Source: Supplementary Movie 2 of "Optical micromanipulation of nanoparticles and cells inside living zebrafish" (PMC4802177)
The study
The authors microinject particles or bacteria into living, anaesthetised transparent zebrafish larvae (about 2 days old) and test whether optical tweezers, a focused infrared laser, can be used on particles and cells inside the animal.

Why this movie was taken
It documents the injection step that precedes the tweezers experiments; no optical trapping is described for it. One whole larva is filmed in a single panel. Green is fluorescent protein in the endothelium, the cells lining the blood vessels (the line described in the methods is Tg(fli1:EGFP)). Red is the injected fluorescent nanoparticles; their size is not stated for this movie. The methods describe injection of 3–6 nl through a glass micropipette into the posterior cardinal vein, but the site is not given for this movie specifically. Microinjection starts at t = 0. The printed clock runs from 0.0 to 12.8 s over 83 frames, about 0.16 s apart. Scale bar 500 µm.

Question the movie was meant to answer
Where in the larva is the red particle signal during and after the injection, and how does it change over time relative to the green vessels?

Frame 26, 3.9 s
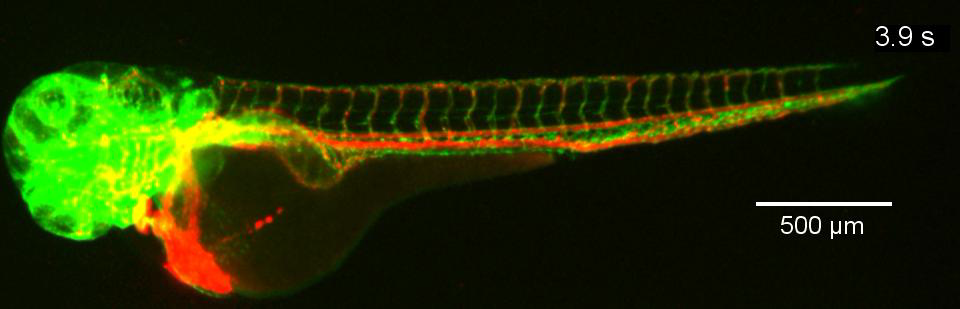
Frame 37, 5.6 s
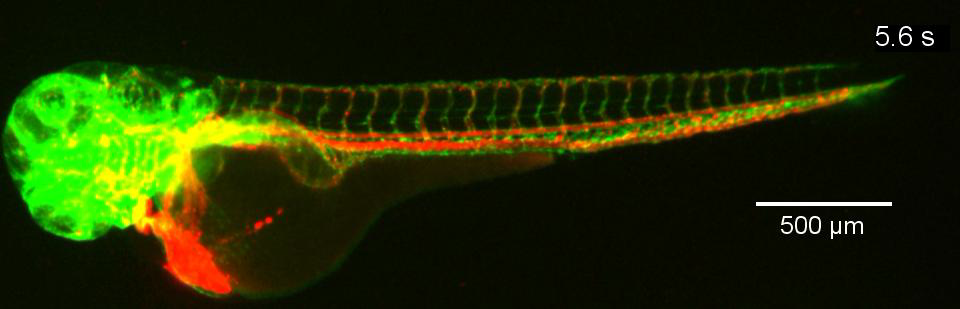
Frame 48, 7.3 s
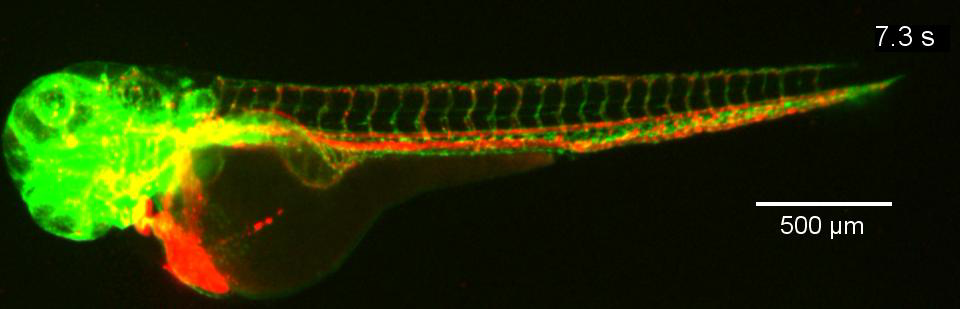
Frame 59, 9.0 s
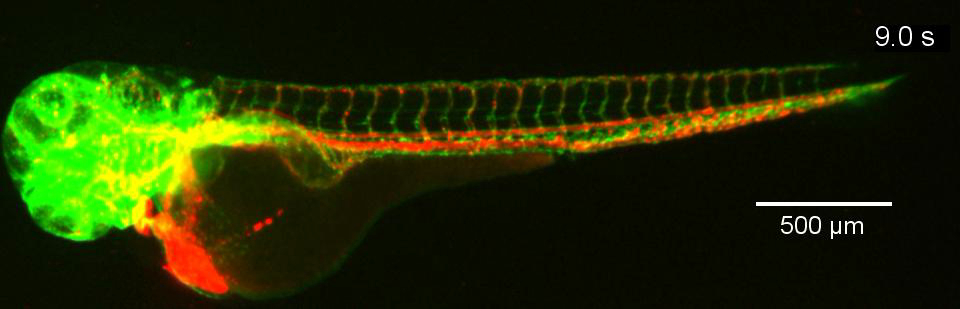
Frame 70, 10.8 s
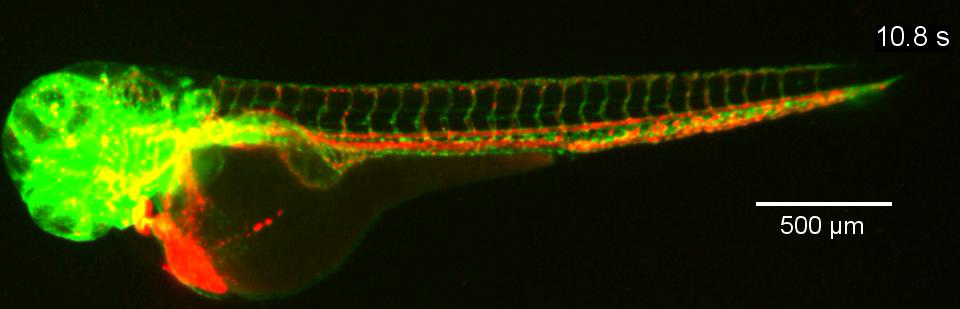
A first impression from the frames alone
Caudal plexus accumulates particles within seconds, while its draining vein does not gain. Frames: after the first slug leaves the tail (about 3.9-5.6 s), the plexus becomes progressively brighter and patchy. Several patches stay in place, while the caudal artery changes little and the posterior cardinal vein thins. Established: in zebrafish larvae, venous scavenger endothelium and macrophages in this region clear nanoparticles. Inference: capture may begin on nearly the first passes, far earlier than the minutes-to-hours at which it is usually scored. Slow filling of poorly perfused side channels is the main alternative.

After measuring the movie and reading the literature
Injected particles collect in tail veins within seconds
In one zebrafish larva, within about ten seconds of injection, red particle signal built up in patches of the tail's vein network more than in the artery feeding it, and it did not drop when slowed tail blood flow sped up for about a second, although whether the particles stuck or merely filled slow channels was not tested.

What this one movie cannot show comes first. There is one larva, no inert tracer, no mutant and no recording beyond 12.8 s. Kinetic fits do not separate particle capture from slow filling. Capture is therefore a judgement.

The caudal vein plexus is the venous network that returns blood from the larval tail; its scavenger endothelium and macrophages remove particles (established).

The observation is real. From frame 26 to the end the plexus brightens from 109 to 173 units and the artery beside it from 135 to about 147; slopes are 5.8 and 2.2 units/s. In 142 of 180 plexus blocks the gain exceeds 25 units, none loses that much. In 48 of 180 the late minimum is above the earlier maximum, against 0 of 56 caudal artery blocks, 1 of 121 cardinal vein blocks and none when time is reversed. Unclipped pixels rise too. But 23 of 56 artery blocks also gain more than 25, so the input rose, and only 2 of 44 blocks of the proximal caudal vein pass the floor test. The trunk cardinal vein does not gain; its slope cannot be told from zero.

Tail flow, which the first reader did not measure, is unsteady. Distal arterial speed falls from about 520-750 to 70-140 um/s, recovers near 10 s, and falls again. That strengthens the slow-filling alternative. It also gives a partial test: on recovery only 6% of 157 blocks dropped, and at comparable fast flow the plexus had gone from 120 to 158, the artery from 128 to 147. A brief dimming of blood in the distal artery was not followed by the plexus. Both tests are weak: returning blood was bright and the intervals lasted about a second.

Seen: a growing, mostly immobile signal confined largely to the plexus. Untested: attachment, cell type, receptor, and any role of the flow slowdown. I put retention as the main cause at about 50%, slow filling at 33%.

The source paper says that adhesion and macrophage uptake increase with time, while its only figure of this experiment stops at 3 s. The nearest opened paper, PMC9665412, shows Stabilin-2-dependent holding of nanoparticles in this vein at 1 h and cites sequestration in much less than 1 h. Only the seconds-scale regional record in one fish is left as new, so this is an early view of a known process.

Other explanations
1. Slow filling of poorly perfused side channels, no sticking: about 33%. For: fits equally well, flow measured slow and unsteady, lumen depth unknown, artery input itself rises in 23 of 56 blocks, some of the strongest blocks start late and climb slowly, and lack of washout is weak because the returning blood is also bright. Against: 84 of 180 plexus blocks end above the highest value reached during frames 5-36, which include the bolus, and some of the hottest were perfused at 2 s.
2. Reversible crowding of particles, clumps or particle-loaded cells in slow flow: about 14%. For: bright clumps move along the artery at frames 48-65 and 70-83; flow falls about tenfold. Against: no reversal in about 1-2 s of restored flow, which is short.
3. Cardinal vein dimming as proof of extraction: not supported. Bolus tail, other tributaries and the drop in tail flow explain it as well; slope interval includes 0.
4. Clipping, drift, bleaching or display change: about 3%. Against: unclipped pixels rise, green and yolk flat, background 8.6 to 8.3.

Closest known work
Nearest: PMC9665412 (opened in passages). Same: about 2-day zebrafish, duct of Cuvier injection, nanoparticles held in the caudal vein by scavenger endothelium through Stabilin-2, cites sequestration in much less than 1 h. Differs: imaged at 1 h, other particles, has mutants. Left as new: only the 4-13 s regional time course and its coincidence with a tail flow slowdown, in one larva.
PMC12444974 (opened): rapid build-up of DNA nanosheets in the same tissue, imaging from 0.25 h, mainly endothelial.
PMC8308170 (opened): review; 1000 nm polystyrene on endothelium 'some minutes' after injection.
PMC3182912 (opened): mouse liver, 1 minute after infusion, about 90% of detected adenovirus in sinusoidal endothelium. 
PMC5829502 (opened): microcapsules in adult zebrafish, retention and aggregates in branched slow vessels; supports the rivals.
PMC5256111 (abstract) and PMC12363862 (abstract): fast clearance in mouse; sub-second particle tracking in zebrafish. Not opened.

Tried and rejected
Kinetic separation of filling from capture: undecided. First block comparison (44 of 158 vs 0 of 50) replaced by one with the same block size for all vessels, later matched windows and a reversed control. Pixel test against first-pass peak in the cardinal vein: window closed before its peak near 4.5 s, not used. Heart rate: aliased at 6.4 frames/s. Vein/artery ratio as extraction: clipped, bolus tail, mixed inflow. Natural dim-blood washout test: favourable but too brief to decide. Other movies as controls: unsuitable.

